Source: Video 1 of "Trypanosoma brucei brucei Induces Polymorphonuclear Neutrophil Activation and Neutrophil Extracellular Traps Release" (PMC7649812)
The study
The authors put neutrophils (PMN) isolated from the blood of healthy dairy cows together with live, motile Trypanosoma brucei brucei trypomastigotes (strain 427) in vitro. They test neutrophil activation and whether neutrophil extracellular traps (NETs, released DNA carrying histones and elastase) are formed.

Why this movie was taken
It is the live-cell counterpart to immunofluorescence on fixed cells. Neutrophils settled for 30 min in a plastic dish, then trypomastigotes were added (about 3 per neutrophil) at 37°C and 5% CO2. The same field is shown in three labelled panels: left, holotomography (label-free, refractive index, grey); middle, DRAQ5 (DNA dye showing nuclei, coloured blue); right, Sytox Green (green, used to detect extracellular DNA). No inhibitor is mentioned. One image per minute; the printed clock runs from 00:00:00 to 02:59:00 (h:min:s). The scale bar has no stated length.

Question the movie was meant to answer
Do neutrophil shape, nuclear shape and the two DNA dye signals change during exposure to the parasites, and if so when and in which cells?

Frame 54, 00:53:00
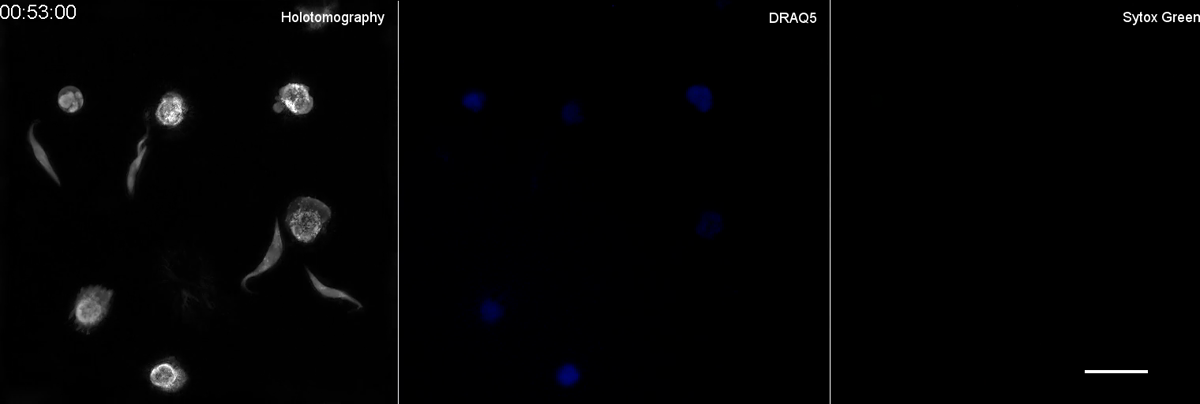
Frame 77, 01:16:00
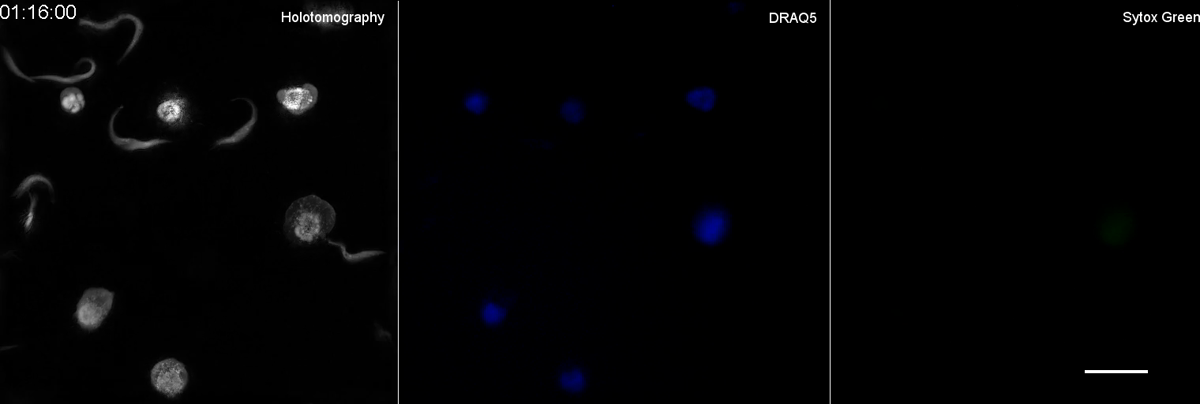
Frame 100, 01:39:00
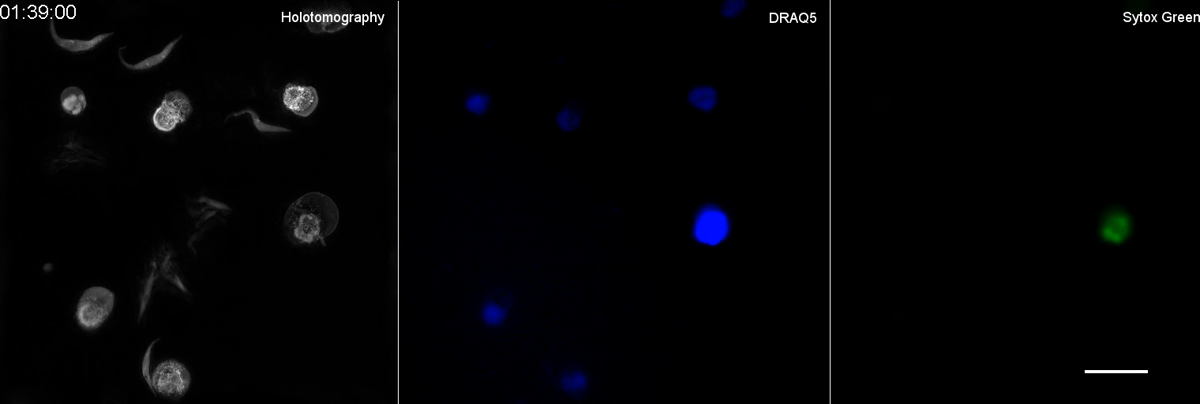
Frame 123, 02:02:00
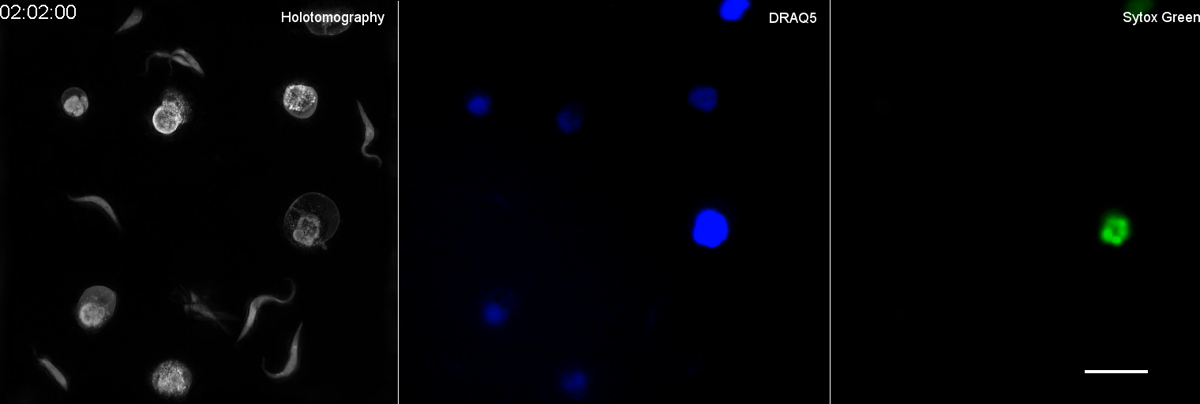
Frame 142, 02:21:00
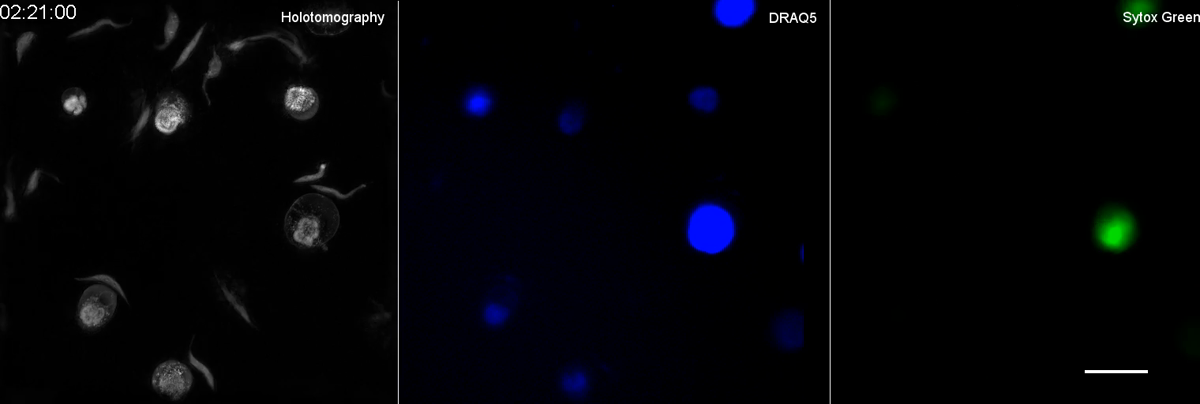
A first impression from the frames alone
A granule-free veil appears before leakage and becomes a balloon around a retained segmented nucleus. Seen: the right-hand cell makes a protrusion near 0:38 and carries a persistent pale veil from about 0:42. Sytox Green first appears at about 0:57-1:01. The veil then rounds into a thin-walled balloon while the nucleus shrinks to an eccentric segmented ring that stays inside for about two hours. Other cells keep caps for a long time with little or no dye entry. Established: lytic neutrophil death can swell the membrane, and classical NETosis usually loses the lobes before DNA is expelled. Inference: cap formation may be an early, initially tolerated state of cortex detachment or osmotic swelling that can stall or proceed to lysis without a NET. A fixed-time Sytox Green count could score such cells as NETs.

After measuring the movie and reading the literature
Neutrophil balloons and leaks but keeps its nucleus
In one field of cattle neutrophils mixed with trypanosomes, the two cells that became strongly dye-positive in full view (2 of 6) had a pale cap before the dye entered and kept a compact, lobed nucleus inside a closed outline until the film ended, which looks like cell bursting rather than release of a DNA net.

What is missing comes first: there is no parasite-free movie and no same-cell NET staining, so neither the trypanosomes' role nor the mechanism can be tested here.

The sequence itself is real. The right-hand neutrophil blebs at 0:35-0:38, carries a pale, granule-poor veil from about 0:42 and becomes a thin-walled balloon that stops growing near 1:40. Sytox Green is zero until frame 55, then climbs slowly. The veil leads by about a quarter of an hour, and the nucleus remains a segmented ring to the end.

The upper-left neutrophil repeats the order. It carries a smooth cap for an hour or more; at frame 139 the cap pales and Sytox begins a steep climb, while the lobes stay sharp for the remaining 41 min. A slight Sytox drift precedes the step. In both cells dye stays on the nucleus at eightfold gain. Membrane failure without a net is the simplest reading of these two cells.

Several results narrow the claim. Five of six cells have a cap but only two leak strongly, so a cap does not predict leakage within three hours; one cap retracts and re-forms, and two begin as spiky skirts that may be ordinary spreading. The bottom cell starts a faint late rise without an eccentric cap. The cap's optical density falls before as well as after dye entry. Nuclear shrinkage is not shown, because granules are included early and the late Sytox area rises near display ceiling.

The source paper mentions bubbling and lysis but reads the sequence as NETosis. Its timeline does not fit its own movies. Video 2 shows this same cell shifted by 31 minutes and cuts from balloon back to intact cell at frames 149-150. The Figure 4C panel labelled 180 min matches about 30 min of the main movie, before cap or dye; the 24 min panel matches 55 min; the 154 min panel matches 2:25. Statements on nuclear expansion or degeneration at 180 min lose support from that panel. Histone/elastase staining in other fields is not affected.

Published NETosis imaging shows lobes merging before rupture; DNA retained in necrotic neutrophils, separate counting of permeabilized cells and swelling-linked permeabilization are known. This is a new case of a known kind: a dated cap-then-leak order in two cells, three capped cells without strong leak, and a corrected time axis.

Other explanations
What kind of death (exclusive): lytic without NET 75%; stalled or early NETosis 15%; other or mixed 10%. NETosis: for, histone/elastase DNA is reported in other fields at 120 min, late Sytox area rises to about 700 px, and the upper-left cell is followed for only 41 min; against, no lobe loss in 125 min after dye entry in the right cell.
What causes it (separate question): unrelated to parasites (aged, apoptotic, light- or dye-stressed cells) about 40%; for, imaging every minute with two dyes and the upper-left cell is small, dense and smooth from frame 1; against, nothing decisive; not testable without a control.
What the caps are (separate question): at least some caps are ordinary spreading, with lysis independent, about 25-30%; for, ruffled skirts, retraction, 5 of 6 cells capped; against, smooth closed balloons in the right and upper-left cells.
Focus or display artefact: under 3%; the balloon also appears in the separately rendered Video 2.

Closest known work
Nearest: the source, PMC7649812 (opened): same cell, bubbling and balloon shown, read as NETosis. Left as new: dated cap-then-dye order in 2 of 2 cells, 3 of 5 capped cells without strong leak, lobed nucleus retained, and the corrected time axis.
PMC5423591 (opened): live human neutrophils; DNA stays inside necrotic or apoptotic cells and end-point readings mislead; no cap stage in the passages read.
PMC6138659 (opened): chromatin swells, lobes merge, membrane ruptures; here chromatin stays lobed.
PMC10285529 Trapalyzer (opened): counts Sytox-positive permeabilized neutrophils separately from NETs, so the counting caution is already in print; its permeabilized cells look cloudy, not lobed.
PMC10657445 (opened): osmoprotectant delays permeabilization and swelling activates NINJ1, in other cell types.
PMC13610484 Coxiella (opened): SYTOX-positive lytic death read as NETs; no cap stage in the passages read.
Title/abstract only: PMC5095114, PMC10626426, PMC10900668, PMC13558649, PMC11174527. PMC7132277 (cytoskeleton disassembly in NETosis) could not be opened, so prior description of early blebbing there is unchecked.

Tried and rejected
Outline area of the right cell after frame 104: rejected, interior falls below threshold. Rim readings of 49-59 px: passing parasites. 'Nucleus shrinks': not supported, granules confound it. Cap index as a clean marker of leakage: rejected, it also falls before dye entry. Automatic Sytox onset for upper-middle (index 121): spurious, baseline variance zero; the visible rise is in about the last 10 min. Video 2 as a replicate, and its apparent recovery to a round cell: rejected, wrapped time series. Video 2 first frame reused exactly as its last: not found. Cap as predictor of strong leak within 3 h: not supported, 2 of 5.

